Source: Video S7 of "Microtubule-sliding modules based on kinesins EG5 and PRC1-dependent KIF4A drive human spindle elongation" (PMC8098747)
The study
The authors deplete or inhibit spindle proteins, singly and together, in living human RPE-1 cells and ask what each contributes to anaphase spindle elongation. PRC1 crosslinks antiparallel microtubules; KIF4A (kinesin-4) and EG5 (kinesin-5) are motor proteins.

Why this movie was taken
To follow a marked stretch of microtubules in the spindle midzone, the region between the separating chromosomes. Cells stably express photoactivatable PA-GFP-α-tubulin (green, fluorescent after 405 nm activation); SiR-DNA marks chromosomes (magenta). After anaphase onset, tubulin was activated along a line across the spindle, perpendicular to its long axis, between the chromatids. Three cropped panels, top to bottom: control; PRC1 siRNA; KIF4A siRNA plus EG5 inhibition (the drug STLC). One central confocal plane. Frames 1 s apart (top) and 0.8 s apart (others); playback rates were adjusted so that all panels end together. Printed clocks run from 0 to 40 s; whether 0 is exactly the moment of activation is not stated. Scale bar 1 µm.

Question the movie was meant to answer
How do the photoactivated midzone microtubules behave over time in each condition?

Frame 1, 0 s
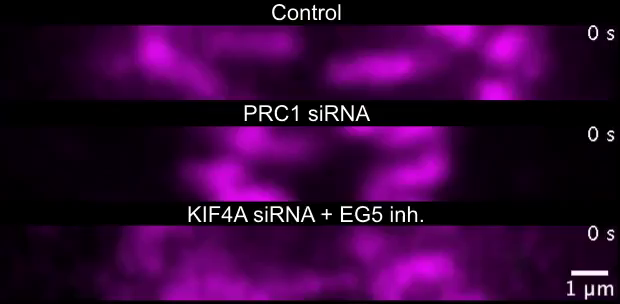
In each of these RPE-1 cells, anaphase has begun and two sets of sister chromatids face each other along the spindle axis. SiR-DNA shows the two sets with a gap between them, and chromosome arms trail into it, as expected when kinetochores lead. In the third cell, faint chromatin still reaches across much of the gap. The control's sets are farthest apart, roughly 9-10 µm between their brightest parts, against about 5 µm in the PRC1-depleted cell and 6-8 µm in the third, whose chromatin is diffuse. The cells may therefore differ in anaphase progress, and one time point cannot assign that to the treatments.

The gap holds the midzone, where microtubules from opposite halves overlap with their plus ends inward. From other work, PRC1 crosslinks these antiparallel overlaps and recruits KIF4A, which can slide microtubules and restrain plus-end growth (PMC8500333), while tetrameric EG5 walks toward both plus ends and pushes the halves apart. Sliding would help elongate the spindle and separate the chromosomes.

A tubulin mark tests this: oppositely oriented microtubules sliding apart should split one stripe into two poleward-moving ones, whereas without sliding it should stay single, and turnover would make it fade. No PA-GFP-tubulin stripe is visible yet, so this frame probably precedes activation, and microtubule behaviour cannot yet be read.

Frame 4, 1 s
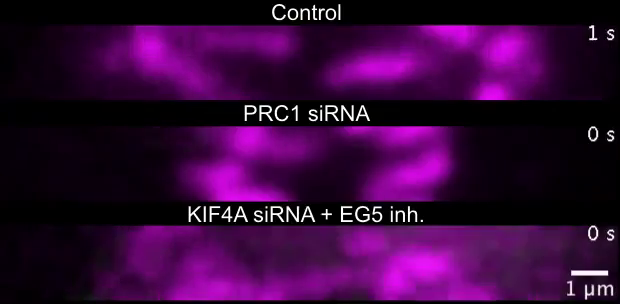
The third cell, with KIF4A depleted and EG5 inhibited, is the only one whose signal changes. A weak, diffuse haze in the PA-GFP-tubulin channel now spreads across its spindle and beyond one chromosome set, without forming a stripe. This may be the start of activation: some of the tubulin converted by the 405 nm light would be unpolymerised dimer, which can diffuse over micrometres within about a second, while tubulin built into microtubules should stay as a band. However, the SiR-DNA background also rises, so stray activation light or a change in background remains possible. The haze says nothing yet about sliding.

In the control and PRC1-depleted cells no tubulin mark has appeared, and the chromosome sets keep essentially the same spacing. That does not mean anaphase has stalled: in another control cell of this study sister kinetochores separate at about 4 µm/min, so the gap would widen by less than 0.1 µm in a second, too little to resolve here.

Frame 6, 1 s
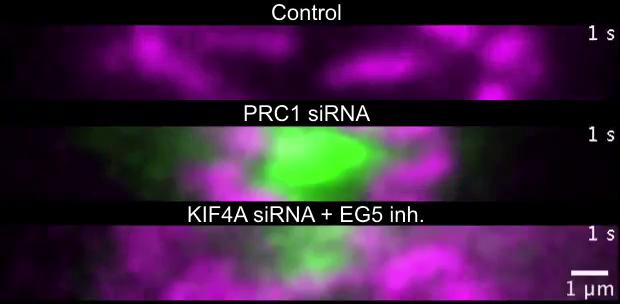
The 405 nm light has now marked tubulin in the midzone of both treated cells, giving each its starting reference. The PRC1-depleted cell gains an intense PA-GFP-tubulin patch between its chromatids, and the KIF4A-depleted, EG5-inhibited cell a weaker, uneven one. Such sudden onset reflects photoconversion of tubulin already there, not microtubule growth. Since the third cell's mark forms only now, its earlier haze was more likely background or stray light than activation of the line.

The PRC1-depleted cell's patch spans nearly 3 µm along the spindle and looks saturated, so it probably combines microtubules with activated free dimer. The faint signal beyond its chromosomes fits dimer spreading, though scattered light could contribute. Only polymer should persist as a band, so this width is not yet evidence of sliding. Brightness cannot rank microtubule amounts, because expression and activation may differ between cells.

The control remains unmarked, and no chromosome set visibly separates further.

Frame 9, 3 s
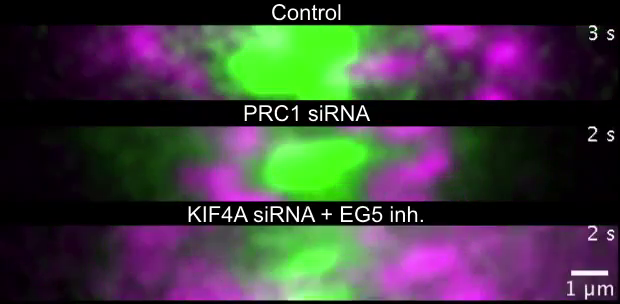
The control midzone now receives its mark, so all three cells have a reference. PA-GFP-tubulin first appears as mottled haze reaching past one chromosome set, then within about a second as a saturated patch about 3.5 µm long between the chromatids. The distant haze mostly vanishes as the patch forms, so it was probably stray activation light rather than tubulin. Because the control's mark began later than the others', equal clock times are not equal times after activation.

The PRC1-depleted cell's patch loses part of its flanks while weak signal beyond the chromosomes rises slightly, as expected if free dimer diffuses away and leaves mostly polymer.

In the KIF4A-depleted, EG5-inhibited cell, the mark brightens into two patches. They lie side by side across the spindle, probably as separate microtubule bundles, so this is not poleward splitting. No mark has visibly separated along the axis, and a few seconds is too short to judge sliding.

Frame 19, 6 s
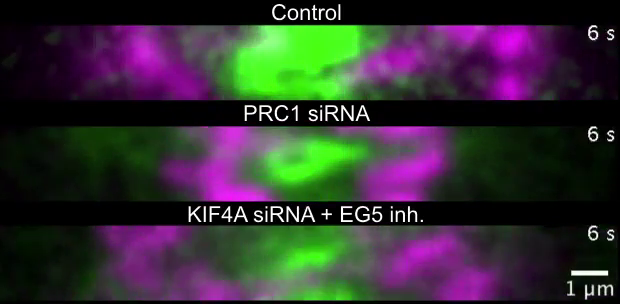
The marks are now shedding their less persistent tubulin, leaving narrower structures that are probably midzone bundles. In the PRC1-depleted cell, the PA-GFP-tubulin patch thins across the spindle and dims inside near one end, while its length along the axis stays close to 2.5-3 µm. Diffusing free dimer would explain the early loss at its edges; microtubule turnover, bleaching or bundles leaving the focal plane could add to the later dimming. The dim spot is local and its rims remain joined, so it is not two stripes moving poleward.

In the KIF4A-depleted, EG5-inhibited cell, the surrounding haze falls and the two side-by-side bundles stay near the middle. The control's still-saturated mark opens a gap beside a chromosome arm, probably between bundles, but keeps most of its axial length.

No mark has split along the axis. If sliding matched the 4-5 µm/min at which control chromosomes separate, it would move the halves only 0.2-0.3 µm further apart in these three seconds, far less than the length of the mark, so even the control cannot yet be judged.

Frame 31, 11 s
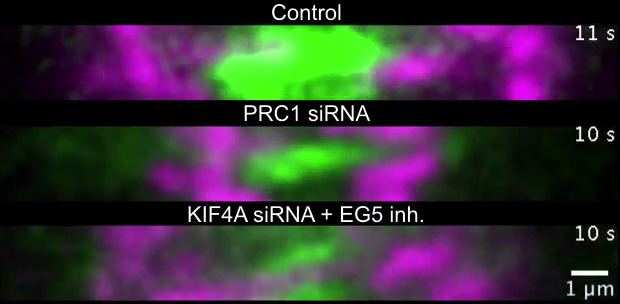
The control's marked midzone is spreading along the spindle axis, as expected if oppositely oriented microtubules slide apart, though sliding alone probably cannot explain it. Its PA-GFP-tubulin patch lengthens from about 3.5 to 4.5 µm, advancing first toward one chromosome set, then toward the other. The sets also separate by roughly half a micrometre, much of it late in the interval. At a few micrometres per minute, sliding would give only a fraction of this lengthening, so saturation, bundles shifting into focus or residual free dimer may contribute. Saturation would also hide a split inside the patch.

In the PRC1-depleted cell, the dim spot closes and the mark fades into a slanted band with two brighter foci about 1 µm apart. They remain joined and offset across the spindle, so they could be early sliding or neighbouring bundles.

In the KIF4A-depleted, EG5-inhibited cell, the bundles dim without splitting and the chromosome sets do not clearly separate. Turnover, bleaching or loss of focus could explain the fading.

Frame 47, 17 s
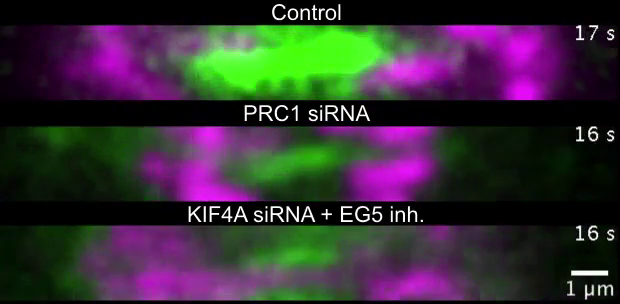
The control midzone keeps elongating along the spindle axis while the chromosomes separate, as expected if sliding is pushing its halves apart. Its PA-GFP-tubulin mark grows from about 4.5 to just over 5 µm, almost entirely toward one chromosome set. That set moves outward by roughly 0.6 µm while the other barely moves. The mark also narrows across the spindle, so uniform spreading of free dimer is a poor explanation. Separation of about 6 µm/min is only modestly above the 4 µm/min of another control cell in this study, so it needs no special explanation, although the one-sidedness suggests some whole-spindle drift. Saturation still hides any split.

In the PRC1-depleted cell, the two foci fade into one slanted band and stay about 1.2 µm apart, so sliding is not resolved. This band is the bright middle of a longer, faint bundle that bows between the two chromosome sets, so its slant probably follows the bundle. One chromosome set shifts outward by a few tenths of a micrometre.

In the KIF4A-depleted, EG5-inhibited cell, both bundles dim near the middle, their lengths only fluctuating. Turnover, bleaching or loss of focus could explain the fading in both treated cells. The third cell's chromatin also changes shape, making its separation hard to judge.

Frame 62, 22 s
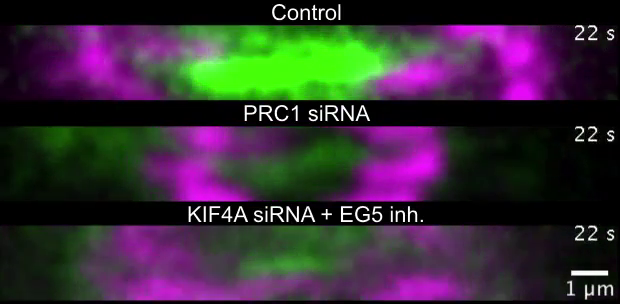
The PRC1-depleted midzone begins to show two marked populations on one bundle, as expected if antiparallel microtubules can slide without PRC1. Its fading PA-GFP-tubulin band lengthens along the bowed bundle that links the chromosome sets, and two foci, still joined, go from just over 1 µm to about 1.7 µm apart by 22 s. They lie in line along the bundle, which makes unrelated neighbouring bundles less likely, while the chromosome sets gain only about 0.2 µm. The foci are faint, so uneven fading could exaggerate the change. Loss of crosslinking may favour the fading through microtubule turnover, but bleaching or defocus would look similar.

The control midzone spreads little, its saturated mark fluctuating between about 5 and 5.5 µm, while one chromosome set moves outward by roughly 0.4 µm. Such fluctuations suggest that changing focus or bundle tilt contributes to the apparent length. Sliding remains possible but is not measurable here.

In the KIF4A-depleted, EG5-inhibited cell, one bundle stays single near the middle. The other leaves view as chromatin and bundles shift sideways, so its disappearance need not mean depolymerisation.

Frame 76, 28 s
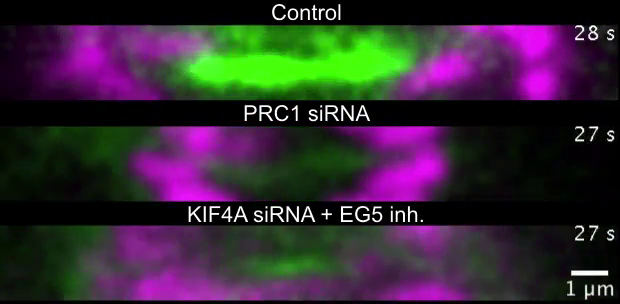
The PRC1-depleted midzone now splits along the spindle axis, the pattern expected when antiparallel microtubules slide toward opposite poles. Its weak PA-GFP-tubulin band separates into two segments of the same bowed bundle, each toward its own chromosome set. Their centres go from about 1.7 µm apart at 22 s to 2.7 µm at 27 s, with a dark gap opening between them. The chromosome sets gain only about 0.3-0.4 µm, so turnover clearing marked tubulin from the centre probably exaggerates the movement. EG5, not targeted here, could supply the force, though the movie does not report its activity.

The control midzone starts spreading again. After about 25 s its mark lengthens from roughly 5 to 6 µm, almost all toward the chromosome set that shifts outward by 0.3-0.5 µm. It also narrows and gains a faint waist, which fits sliding. However, nearly 1 µm in about four seconds is several times faster than chromosome separation, so bundle tilt, focus or drift probably contributes, and saturation hides any split.

In the KIF4A-depleted, EG5-inhibited cell, one thin bundle persists as a single mark, still near the middle and about 2 µm long, as expected if sliding is blocked. Some of its marked tubulin is evidently stable over this time.

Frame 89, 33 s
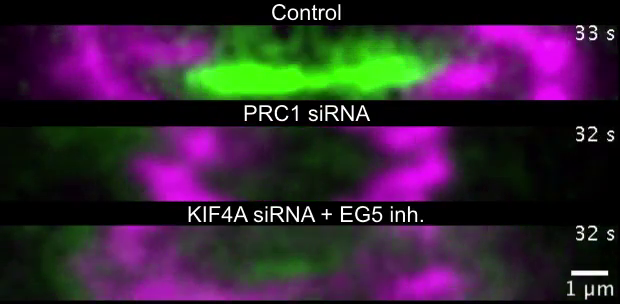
The control midzone is beginning to resolve into two marked populations, as expected if antiparallel microtubules slide toward opposite poles. The waist in its PA-GFP-tubulin mark deepens to a thin neck, mostly after about 31 s. The mark lengthens from roughly 6 to nearly 6.5 µm, again mainly toward the chromosome set that moves outward by a few tenths of a micrometre. The two lobes remain joined and saturated, and bundle tilt or uneven focus could also thin the neck.

In the PRC1-depleted cell, the two separated segments persist on either side of a dark centre, drifting from about 2.7 to 3 µm apart before both sink toward background. They stay on the two arms of one bowed bundle, so their offset across the spindle does not argue against sliding. The continued outward drift favours marked halves carried apart, perhaps by EG5, over chance patches, although they are now too faint for a firm speed.

In the KIF4A-depleted, EG5-inhibited cell, one dimming bundle stays central, unsplit and about 2 µm long, consistent with blocked sliding. Because it outlasts the PRC1-depleted cell's mark, a split there would have been easier to see.

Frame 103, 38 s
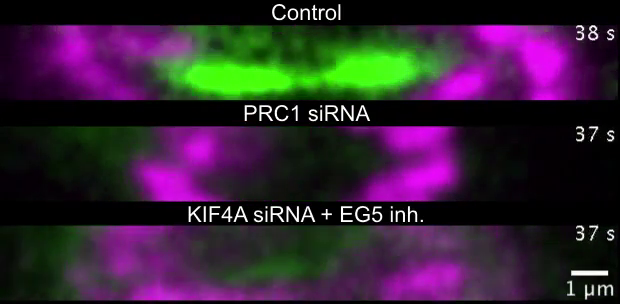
The control midzone now resolves into two marked populations, the pattern expected when antiparallel microtubules have slid toward opposite poles. The saturated PA-GFP-tubulin lobes are now joined only by a thin, fluctuating bridge that lies just below saturation, so marked tubulin has not cleared from the centre. The lobe centres move from about 3.3 to 3.7 µm apart, close to the pace of chromosome separation, which strengthens the sliding interpretation. Yet the mark's full length does not grow, so much of this shift comes from the lobes' inner ends receding. Probably, fading or turnover has brought the centre below saturation, exposing separation built up earlier; unmarked tubulin added at the inward-facing plus ends would also dim the centre. One chromosome set moves outward by about 0.4 µm while the other shifts slightly the same way, so some of this is whole-spindle drift.

In the PRC1-depleted cell the separated segments have sunk almost to background and no longer add to the test. In the KIF4A-depleted, EG5-inhibited cell, one faint, tilting bundle remains central and unsplit, as expected if sliding is blocked, although fading limits detection of a small split.

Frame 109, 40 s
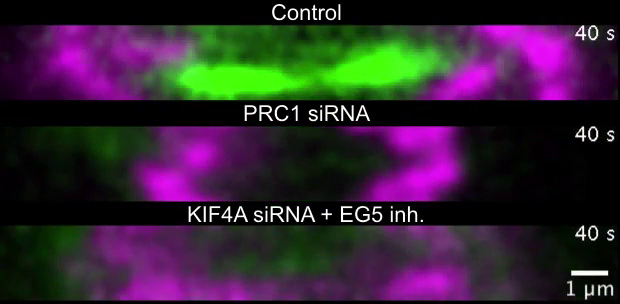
The control midzone ends as two marked microtubule populations joined by a thin neck, still the pattern expected if antiparallel halves have slid apart. The PA-GFP-tubulin lobes reach outward, taking the mark to about 7 µm with lobe centres nearly 4 µm apart, but much of the lengthening comes in one late step as one lobe tilts and changes shape, so that step is probably reorientation or focus rather than a burst of sliding. The neck still carries marked tubulin, so the two populations have not fully cleared each other.

In the KIF4A-depleted, EG5-inhibited cell, the last bundle fades into a faint, elongated remnant that is barely above the haze but still central. It has never visibly split, consistent with blocked sliding, although at this brightness turnover, bleaching or defocus would hide a small separation. In the PRC1-depleted cell, only faint, flickering streaks remain. Chromosome spacing barely changes in these two seconds. With one cell per condition, this comparison is suggestive rather than conclusive.

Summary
In anaphase, overlapping antiparallel microtubules link the two spindle halves. PRC1 is known to crosslink them, and KIF4A and EG5 can slide them apart. Photoactivation gives each midzone a tubulin mark by about 2-3 s.

In the control, the mark lengthens from about 3.5 µm at 3 s to 5 µm at 17 s and 6 µm at 28 s. A waist deepens after about 31 s, leaving two lobes spanning about 7 µm at 40 s, their centres nearly 4 µm apart. The chromosome sets separate from roughly 9.5 to 13 µm, about 5 µm/min.

In the PRC1-depleted cell, the mark fades to a slanted band by 16 s, but then splits along one bowed bundle. Two foci just over 1 µm apart until about 20 s reach 2.7 µm at 27 s and about 3 µm at 32 s, with a dark gap between them, before sinking almost to background. Chromosome separation grows by about 1.5 µm.

In the KIF4A-depleted, EG5-inhibited cell, the bundles stay central. One remains single and about 2 µm long, fading to a faint remnant by 40 s. Its chromosome sets gain at most about 1 µm, mostly on one side and with changing chromatin shape.

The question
The movie largely answers it for these three cells. Control marks spread and resolve into two outward-moving populations, as expected for antiparallel sliding (3, 17, 28 and 33-40 s), though saturation hides when the split began and a neck remains. Without PRC1, the mark fades sooner, yet it too separates into two populations (22-33 s), so sliding probably continues; loss of signal from the centre may exaggerate its speed. With KIF4A depleted and EG5 inhibited, the mark stays central and unsplit as long as it can be seen (2, 16, 27 and 38 s), consistent with blocked sliding. A fading mark does not by itself hide sliding, because the PRC1-depleted cell's weaker mark still shows a split. One cell per condition, without either single motor perturbation, cannot establish redundancy between KIF4A and EG5.

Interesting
First, the control mark's full length and its chromosome separation both increase by roughly 3.5 µm. Midzone sliding may therefore carry the chromosomes outward, perhaps through lateral links to kinetochore fibres. Confidence is moderate, because saturation and changing focus affect mark length and the poles are not visible. Unsaturated marks with labelled kinetochores and poles, imaged in three dimensions, would test this.

Second, sliding and stability come apart. The PRC1-depleted mark fades faster than the KIF4A-depleted, EG5-inhibited one, yet it is the one that splits. In a companion recording from this study, the midzone mark halves in roughly 6 s without PRC1, 15 s in the control and 19 s with KIF4A depleted and EG5 inhibited. PRC1 crosslinking may therefore stabilise midzone microtubules, while EG5 can still slide those that remain. Confidence is moderate, since these are single cells, and bleaching and focus may differ. Bleach-corrected decay and mark splitting in many cells, with siRNA-resistant PRC1 rescue and EG5 inhibition added, would test it.

Third, weak PA-GFP-tubulin signal persists beyond one chromosome set in both treated cells. The wider companion recording shows signal gathering near the poles in the control as well, so this is probably not an effect of the treatments. Released dimer may be re-entering microtubules near the poles, but cytoplasmic dimer could contribute. Confidence is low to moderate. A pole marker, or photobleaching that region, would help.

